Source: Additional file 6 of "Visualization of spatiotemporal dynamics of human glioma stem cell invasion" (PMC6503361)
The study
The authors implant human glioma cells into the brains of nude mice and follow them by time-lapse imaging of living brain slices and by 3D imaging of cleared brains. They compare a patient-derived glioma stem cell line, hG008, with the standard glioblastoma line U87.

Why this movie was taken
It is one of a set filming hG008 cells in different brain areas; this one is the corpus callosum. Cells were implanted in the right striatum, and 45 days later the brain was cut into 200 µm slices and cultured. Green is Venus (fused to firefly luciferase), carried by the implanted human cells; mouse tissue is not labelled. Single-panel confocal view, stated as one image every 20 min over 144 h of culture. The printed clock starts at 0 but reads about 2 days 22 h in the last frame, so it may restart partway; this is unsure. The scale bar length is not printed (100 µm in the related figure). No structures are labelled in the frames.

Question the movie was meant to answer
How do the implanted cells behave over time in this brain area, including their shape, movement and position?

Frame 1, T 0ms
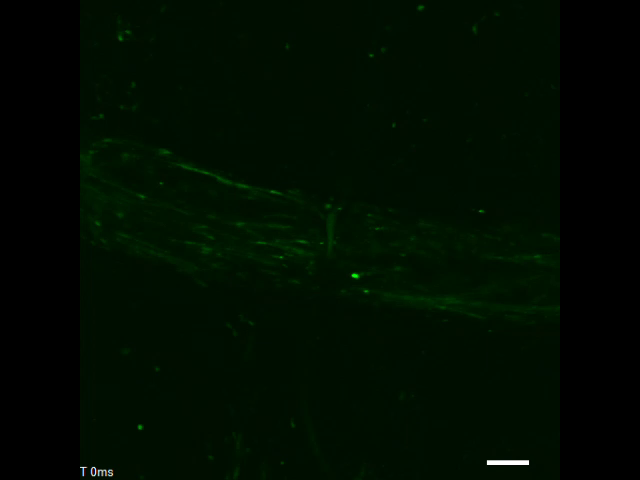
The human glioma stem cells have already invaded the corpus callosum, the sheet of mostly myelinated axons joining the two hemispheres. They were implanted in the striatum 45 days earlier, so cells or their descendants must have left that site to reach this tract. Only the human cells carry Venus; the callosum itself is unlabelled, and the cells' crowding and shared orientation reveal its course. Many are thin and spindle-shaped, drawn out parallel to the axons, and along both margins they line up into nearly continuous strands, though the faint haze there may include out-of-focus processes or tissue autofluorescence. In other work, glioma cells use white matter as a track: a leading process extends along axons, then actomyosin contraction pulls the nucleus forward. The alignment fits such guidance, but one frame cannot show movement.

Cells are more distinct on one side of a short streak crossing the tract, possibly a vessel or a midline feature, and fainter on the other, which could reflect fewer cells or slice depth. Outside the tract, cells are sparse and mostly compact. One intensely Venus-bright, compact cell within the tract could be retracted, preparing to divide or dying. The time-lapse will test whether these cells travel along the tract, change shape, or stay put.

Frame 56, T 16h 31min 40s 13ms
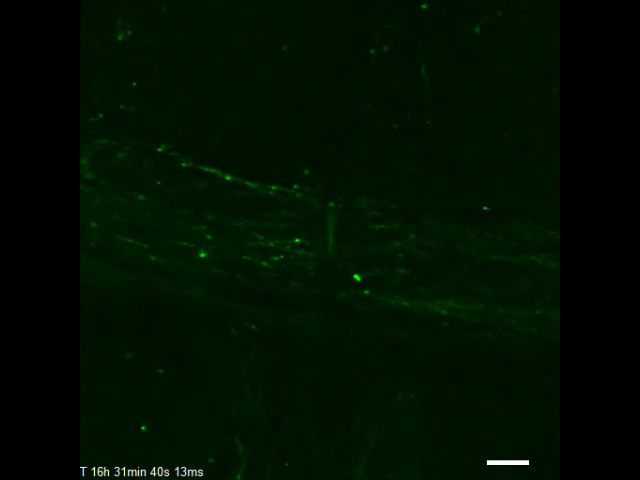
The glioma cells remain in the callosum over these 16.5 hours, but they change shape more than place. The continuous strand along the upper margin gradually resolves into a chain of beads, and many spindles within the tract shorten into compact, Venus-bright spots. The cells are probably pulling in their long processes and gathering cytoplasm around the nucleus, as resting, dividing or stressed cells do; process fragmentation or a slow focus change as the slice settles could look similar. The lower margin strand on the same side fades within the first 8 hours, without cells visibly streaming away.

One dim cluster in that half brightens in place after about 11 hours, consistent with rounding up or cells rising into focus. The brightest body across the midline stays put and by about 3 hours shows two touching, oblique lobes. Its peak brightness holds steady and the lobes do not part, so two adjoining bodies or a compact, inactive cell fits better than a completed division. A spot newly visible just above the upper strand could be a cell leaving it. Far above the tract, a faint elongated cell appears at about 15 hours where nothing was visible before, probably rising into focus. Other outside cells show only slight, largely shared drift, so no sustained migration along the axons is evident yet.

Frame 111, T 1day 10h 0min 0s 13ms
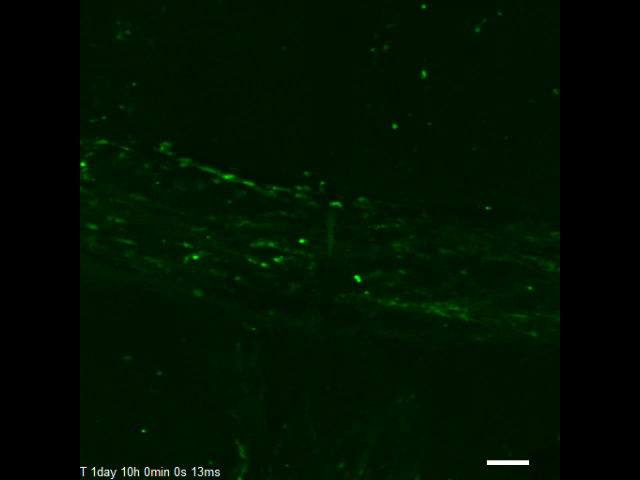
The glioma cells stay in the callosum and remodel locally over these 17.5 hours, with a few making short, independent moves. Upper-strand cells hold their places but look thicker, and many within the tract are again plump and aligned with the axons, which weakens my earlier suggestion of a general retraction.

One bright cell near the midline elongates along the tract at about 22 hours, then compacts slightly nearer the midline. Another is round at first, shows a faint process from about 25 hours, and by 34 hours has branched and begun shifting toward its longest process, away from the midline. Opposite shifts argue against slice drift; these cells are probably probing with processes and hauling the body along by actomyosin contraction. Each covers only about a fifth of a scale bar or less, at most one cell body, far short of sustained migration. A round cell at the upper end of the midline streak flattens across it.

Outside the tract, the faint, elongated cell becomes compact and bright in place. Many spindles brighten while the immobile bright bodies do not, so Venus accumulation or cells coming into focus is likelier than a change in display. The brightest body keeps its two lobes, which do not part.

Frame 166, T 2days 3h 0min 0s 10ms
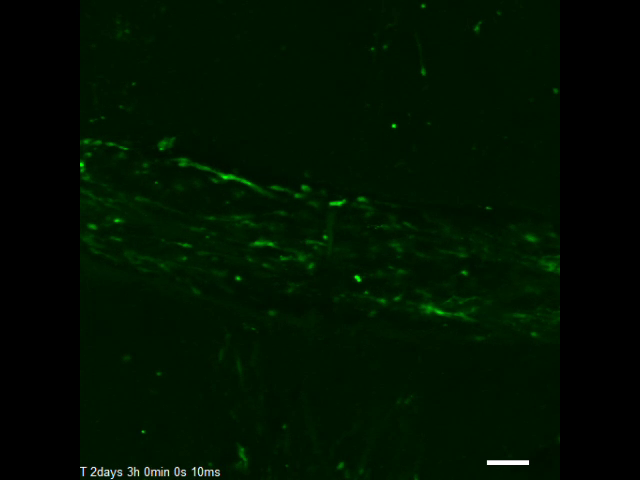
Two callosal glioma cells now move in opposite directions, each into a process it has already sent out, while most bodies stay within about a cell length of where they were. The branched cell's body slides into its longest process between about 36 and 42 hours, away from the midline, so what looks like withdrawal is the body arriving at the tip; it then compacts and dims. The bright cell nearer the midline edges toward it, thins, and by 49 hours has stretched to the midline streak. Both fit a probe-then-pull cycle, probably driven by actomyosin. A small round body appears beside the streak at about 40 hours and stays.

Upper-strand cells fuse visually into smoother lines, and fine axon-parallel processes become clearer within the tract, further evidence against a general retraction. At the top of the midline streak, the flattened cell straightens into a bar along the tract, with a thin link toward its neighbour across the midline at about 42 to 48 hours.

Outside the tract, the compact cell grows a long, fine process away from the callosum from about 38 hours while its body barely moves. Beneath the tract, two dim spindles appear by about 42 hours, and one extends a process toward the callosum from about 46. The brightest body remains fixed, undivided and equally bright, which makes active mitosis unlikely.

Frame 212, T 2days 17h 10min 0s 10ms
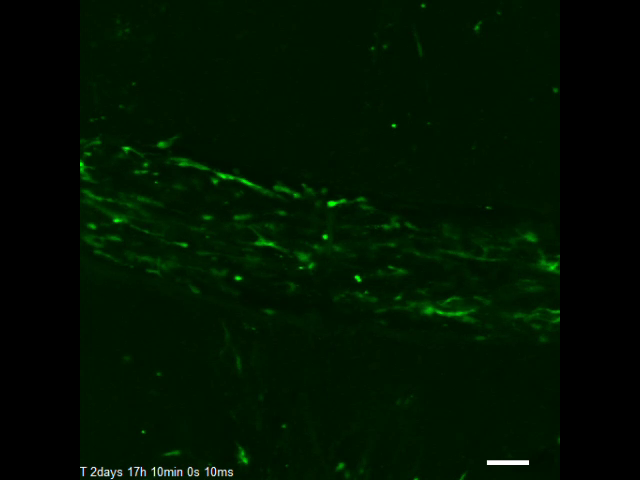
Two glioma cells complete a pull along their own processes, one inside the callosum and one outside it. The callosal cell that had stretched to the midline streak draws its rear forward by about half a scale bar while its front stays there. It shrinks to a remnant by 56 hours and is gone at about 57, most simply by leaving the focal plane; no continuation is seen across the midline. Outside, the cell with the long process now follows it: its trailing end advances from about 54 hours and covers somewhat under half the scale bar by 65, and its compact body becomes a thin spindle further from the tract. Fixed neighbours rule out slice drift. Both fit two-step glioma migration, with anchorage ahead and probable actomyosin contraction behind the nucleus.

Other callosal cells mostly remodel in place. A bright neighbour further from the midline grows an oblique branch from about 61 hours, so not all processes follow the axons, and an upper-margin cell also branches. Just above the tract, a blob becomes a teardrop pointing outward. Two streaks shorten into plump, stationary bodies. The midline bar gathers its Venus at one end late on and re-forms a thin link across the midline, perhaps contact or overlap.

A round cell across the midline fades after 58 hours; it may have flattened, left focus or died. Beneath the tract, one spindle's process reaches close to the lower margin by about 53 hours, but its body stays behind.

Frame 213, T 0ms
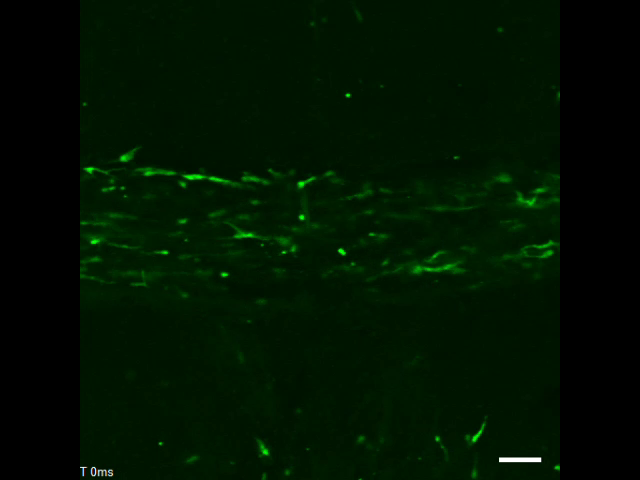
The glioma population is essentially unchanged across this clock restart, which is not a return to the start: the same slice has been repositioned and turned by about eleven degrees. Once the turn is allowed for, bodies across the field keep their mutual positions to within a few micrometres, if the scale bar is 100 µm, so the cells' apparent travel is not migration. The gap is unprinted, but so little remodelling suggests it lasted only a few hours at most.

The spindle that left the tract keeps its distance from its fixed neighbour; over so short a gap this need not mean that it has stopped. The bright cell near the midline keeps its oblique branch, the teardrop cell above the tract still points outward, and a lower-margin cell still holds a process across the axons. All look sharper, more consistent with a slightly better focal plane than with new growth. These cells are probably still sampling directions off the axon track.

The midline bar's thin link persists, perhaps weaker. The spindle beneath the tract dims, consistent with a focus change. Cells beyond the lower side, newly visible with the shifted view, need not be arrivals.

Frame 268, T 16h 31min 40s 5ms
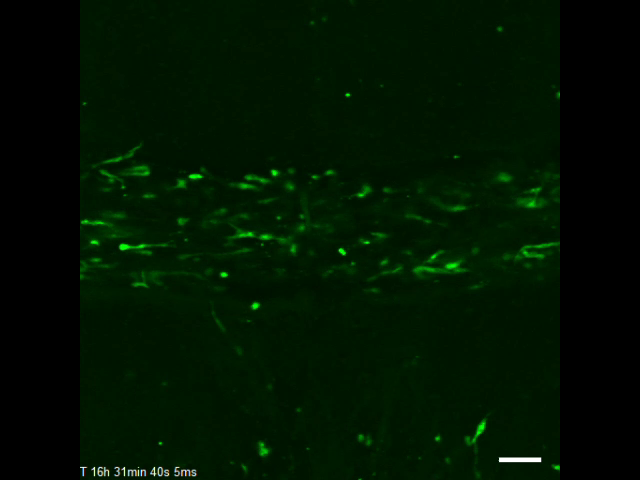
The glioma cells still mostly reshape in place, but one callosal cell now shows a full cycle of process withdrawal and regrowth. It gathers its axon-parallel process into an intensely Venus-bright, round body by 11 to 14 hours, then sends a thin process back along the axons by 16.5 hours. No daughters are resolved, so a reset of the cytoskeleton before another attempt at movement is more likely than division. Several upper-margin cells shorten and separate, breaking up their strand. The midline bar dims from about 5 hours, and so does the small round body beside the streak, which does not visibly cross; retraction or loss of focus could explain both.

The teardrop above the tract becomes a long spindle whose outer tip barely advances while its other end extends back to the tract. A gap between its two halves at about 14 to 16 hours suggests two cells lying end to end. The spindle beyond the upper margin edges outward and is nearly out of view by 14 hours. Beneath the tract, one spindle's fine process reaches the lower margin by about 8 hours and is held there, while its body hardly follows: probing without entry. Far below, another cell's body shifts along its leading process toward the callosum, consistent with nuclear translocation. A cell just beneath the tract brightens by 8 hours and rounds.

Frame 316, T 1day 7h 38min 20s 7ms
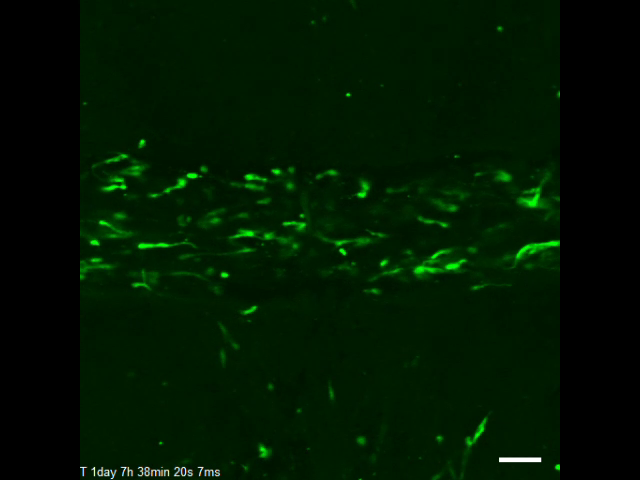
The callosal cell that had rounded up and regrown a process now follows it toward the midline. The thin process reaches furthest at about 24 hours while the bulbous rear barely shifts; the rear then advances nearly half the scale bar and the body becomes a slender spindle. Neighbours hold position, so this is cell movement, probably anchorage ahead followed by actomyosin contraction behind the nucleus. It also supports the earlier rounding as a reset for migration.

Elsewhere, cells mainly reshape in place. From about 22 hours, a cell across the midline stretches a long process along the axons to near the midline streak; later, an upper-margin cell and a lower-margin cell extend processes away from the midline.

The long spindle above the tract separates again from 22 hours. Its outer part draws in its inner end toward a nearly fixed outer tip and becomes compact by 32 hours, while the inner spindle stays: two independent cells fit best, though division or breakage remains possible. Beneath the tract, the fine process at the lower margin is withdrawn between about 17 and 20 hours, so that contact did not lead to entry. The rounded cell beneath the tract elongates again, arguing against death. New faint spindles deeper below may have entered focus.

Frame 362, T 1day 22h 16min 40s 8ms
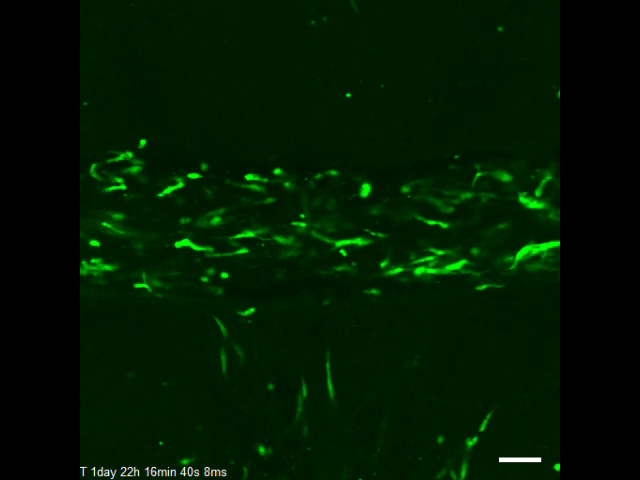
The glioma cell migrating along the callosum toward the midline continues its advance by pulling up its rear. Its leading tip extends until about 36 hours, then nearly stops, while the rear moves steadily and covers just under one scale bar by 46 hours. The spindle shortens and thickens, as expected if a front anchored to the axon track resists probable actomyosin contraction behind the nucleus. As it closes in, the spindle just ahead shortens its facing process, possibly contact-induced withdrawal.

Most other callosal cells remodel in place: a lower-margin process gathers into a compact spot, and a bent upper-margin cell across the midline becomes two-lobed by about 39 hours and a bright oval by 46, perhaps resetting or preparing to divide.

Below the tract, one spindle's end nearest the callosum extends from about 40 hours while its far end stays nearly fixed, favouring real process growth over focus alone. Two newly distinct neighbours share its orientation, perhaps following fibres or vessels. Just under the lower margin, a streak appears at about 35 hours, lengthens away from the tract until about 43, then draws its far end up and is only a small spot at the margin by 46. Shortening toward one fixed end looks like a cell pulling itself into a deeper plane there, though entry into the callosum is not shown.

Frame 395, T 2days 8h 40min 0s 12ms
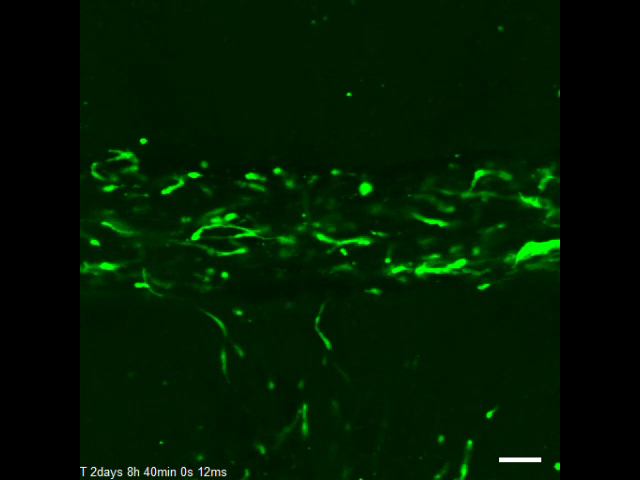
The callosal glioma cell migrating toward the midline starts a second cycle along a new route. It rounds up by about 49.5 hours, sends out a thin oblique process by 51.5, then bends it along the axons past a neighbouring spindle; by 56.7 hours the body has begun to follow. A fragment left near the old front may belong to an overlapping cell, so I may have overestimated that cell's earlier length.

Below the tract, the spindle pointing toward the callosum now travels. Its leading process lengthens from about 52.5 hours to near the lower margin within some three hours, and its rear follows steadily, by about two-thirds of a scale bar between 53 and 56.7 hours. That is roughly 20 µm per hour if the bar is 100 µm, and fits a process anchored ahead with probable actomyosin contraction behind. A bright body at the old rear separates by about 55 hours and stays there as it dims, so the long spindle was probably two cells in line, not one with an abrupt rear release. The small spot at the lower margin fades to a blur by 47 hours, consistent with leaving focus. Entry into the tract is not shown.

The oval upper-margin cell becomes spherical by about 51 hours and stays so without dividing, longer than mitosis usually takes; mitotic arrest, resting or early death are possible.

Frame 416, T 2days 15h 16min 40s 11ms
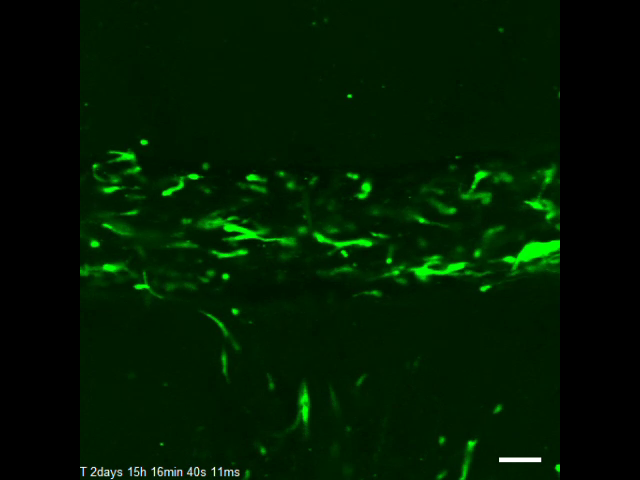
Two glioma cells complete the pulling step of their migration cycles. In the callosum, the cell on the new route pulls its rear forward by just under one scale bar, mostly between 57.5 and 59.5 hours, then settles as a thick body against the neighbouring spindle. Below the tract, the approaching cell's tip barely advances while its rear catches up steadily, by just over one scale bar. It shortens into a tadpole by 59.5 hours and a small spot at the lower margin by 62, then drops to a faint blur by 62.3. The earlier streak shortened to a spot and blurred at this same place at about 47 hours. Two cells vanishing alike at one point, each after pulling up to it, favours both following a common route out of the focal plane over chance deaths. A vessel or gap could provide it, but entry into the tract is still unproven.

The spherical upper-margin cell elongates, then becomes two-lobed from about 59.5 hours. It had this form before it rounded, so renewed spreading explains it at least as well as late division, and the lobes stay touching.

Deeper below, another spindle extends about half a scale bar toward the callosum. Beside it, the blurred body left at the traveller's old position re-forms as a spindle after 59 hours and lengthens along the same line, probably a second cell probing behind the first, though focus contributes.

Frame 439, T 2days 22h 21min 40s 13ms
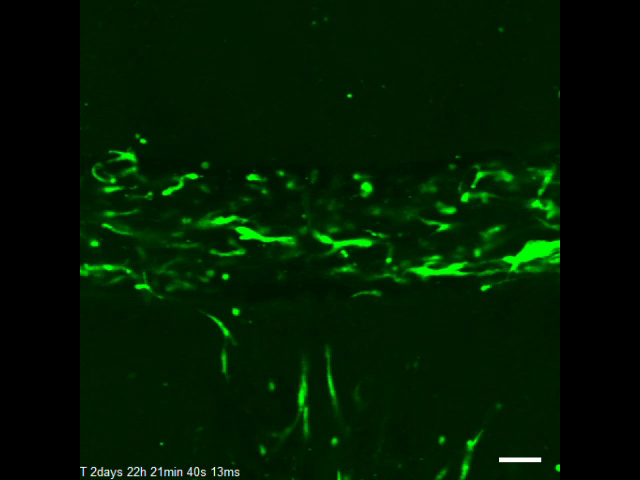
Two glioma cells deep below the callosum advance toward it, repeating the probe-then-pull cycle. One sends a fine process ahead by about 66 hours, and its Venus-bright body shifts forward by 68 hours. Its tip gains just under one scale bar overall, but a faint tail remains, so rear release is incomplete. It lies on the line taken by the spindle that reached the lower margin before it. The larger neighbouring spindle extends more gradually and its bright body follows; by 69 hours a short piece separates behind it, probably an overlapping cell, though division or breakage is possible. Neither reaches the tract. Their near-parallel courses suggest a shared fibre or vessel guide.

In the callosum, the cell that settled against its neighbour draws its rear up by about a quarter of a scale bar, while the joint front barely advances and stops short of the midline.

In the two-lobed upper-margin cell, one lobe stays round while the other draws out into a short process toward the midline at about 64 to 67 hours, then is pulled back, leaving a single rounded body by 70. A lobe that extends and retracts like this is a process, not a daughter, so reversible spreading fits better than late or failed division. Most callosal cells still remodel in place.

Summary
The human glioma stem cells occupy the callosum as a crowd of mostly spindle-shaped cells whose shared orientation suggests guidance by axons. Through the first clock run (to at least 65 hours), most bodies stay within about a cell length while their processes extend, branch and withdraw. Three cells do travel. One callosal cell stretches to the midline by about 49 hours, draws up its rear, and is lost there at 57. Another slides into its own process, away from the midline, by 42. Outside the tract, a third grows a long process from about 38 hours and follows it from 54.

After the clock restart, when the slice is also turned but little else has changed, one callosal cell rounds up by 11 to 14 hours, probes, and pulls its rear toward the midline until about 46. It starts a second cycle near 49.5 hours and brings up its rear at about 58. Below the tract, one spindle covers nearly two scale bars between about 53 and 62 hours before fading at the lower margin; two others advance by 69.

Migration is therefore intermittent: a process leads and the body follows, probably through anchorage ahead and actomyosin contraction behind. Venus brightens several-fold in the tract while immobile bright bodies hold steady or fade, so accumulation or focus explains it better than imaging settings.

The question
The movie answers the question partly. Shape is clearest: callosal cells stay mainly elongated along the tract but repeatedly round up, branch and re-extend, as the second-run frames at 16.5, 46 and 70 hours show. Movement is sporadic: most cells remodel in place, while a few advance in bursts of up to about one scale bar in the tract and more below it. Position changes little: the population still fills the callosum at the end, and I saw no resolved cell cross the midline or clearly enter from below, although one reached the midline and two pulled up to the lower margin before leaving view.

Single-plane imaging, overlapping cells and the clock restart limit tracking, speeds and cell counts. The movie cannot show how the cells first arrived, and it does not compare them with U87.

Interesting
Spindles below the callosum run nearly parallel to one another and across the callosal axis (second run, 46 to 70 hours), and two cells pull up to the same point at the lower margin and fade there, near 47 and 62 hours. In living mice, glioblastoma cells often enter the callosum along vessels and can move across its fibres that way (PMC11387418). A vessel could guide these cells too, or a separate fibre bundle; the shared route is clear, the guide is a guess. Vessel, myelin and axon labels with z-stacks would identify it and show whether the cells enter.

One callosal cell rounds up before each new advance, without resolved daughters. Rounding may reset adhesion and polarity. I am fairly confident of the sequence, less of its cause. An upper-margin cell also turns spherical, for longer than mitosis usually takes, then sends out and pulls back a process without dividing. Nuclear, cell-cycle and actin reporters would show what rounding means, and myosin II inhibition would test the pulling step.

The migrating callosal cell's front stalls against its neighbour, short of the midline, and an earlier one stopped advancing at the midline. Contact inhibition or a midline cue could stop them, but two cases make this weak. Tracking many cells, or laser-ablating the neighbour, would test whether advance resumes.

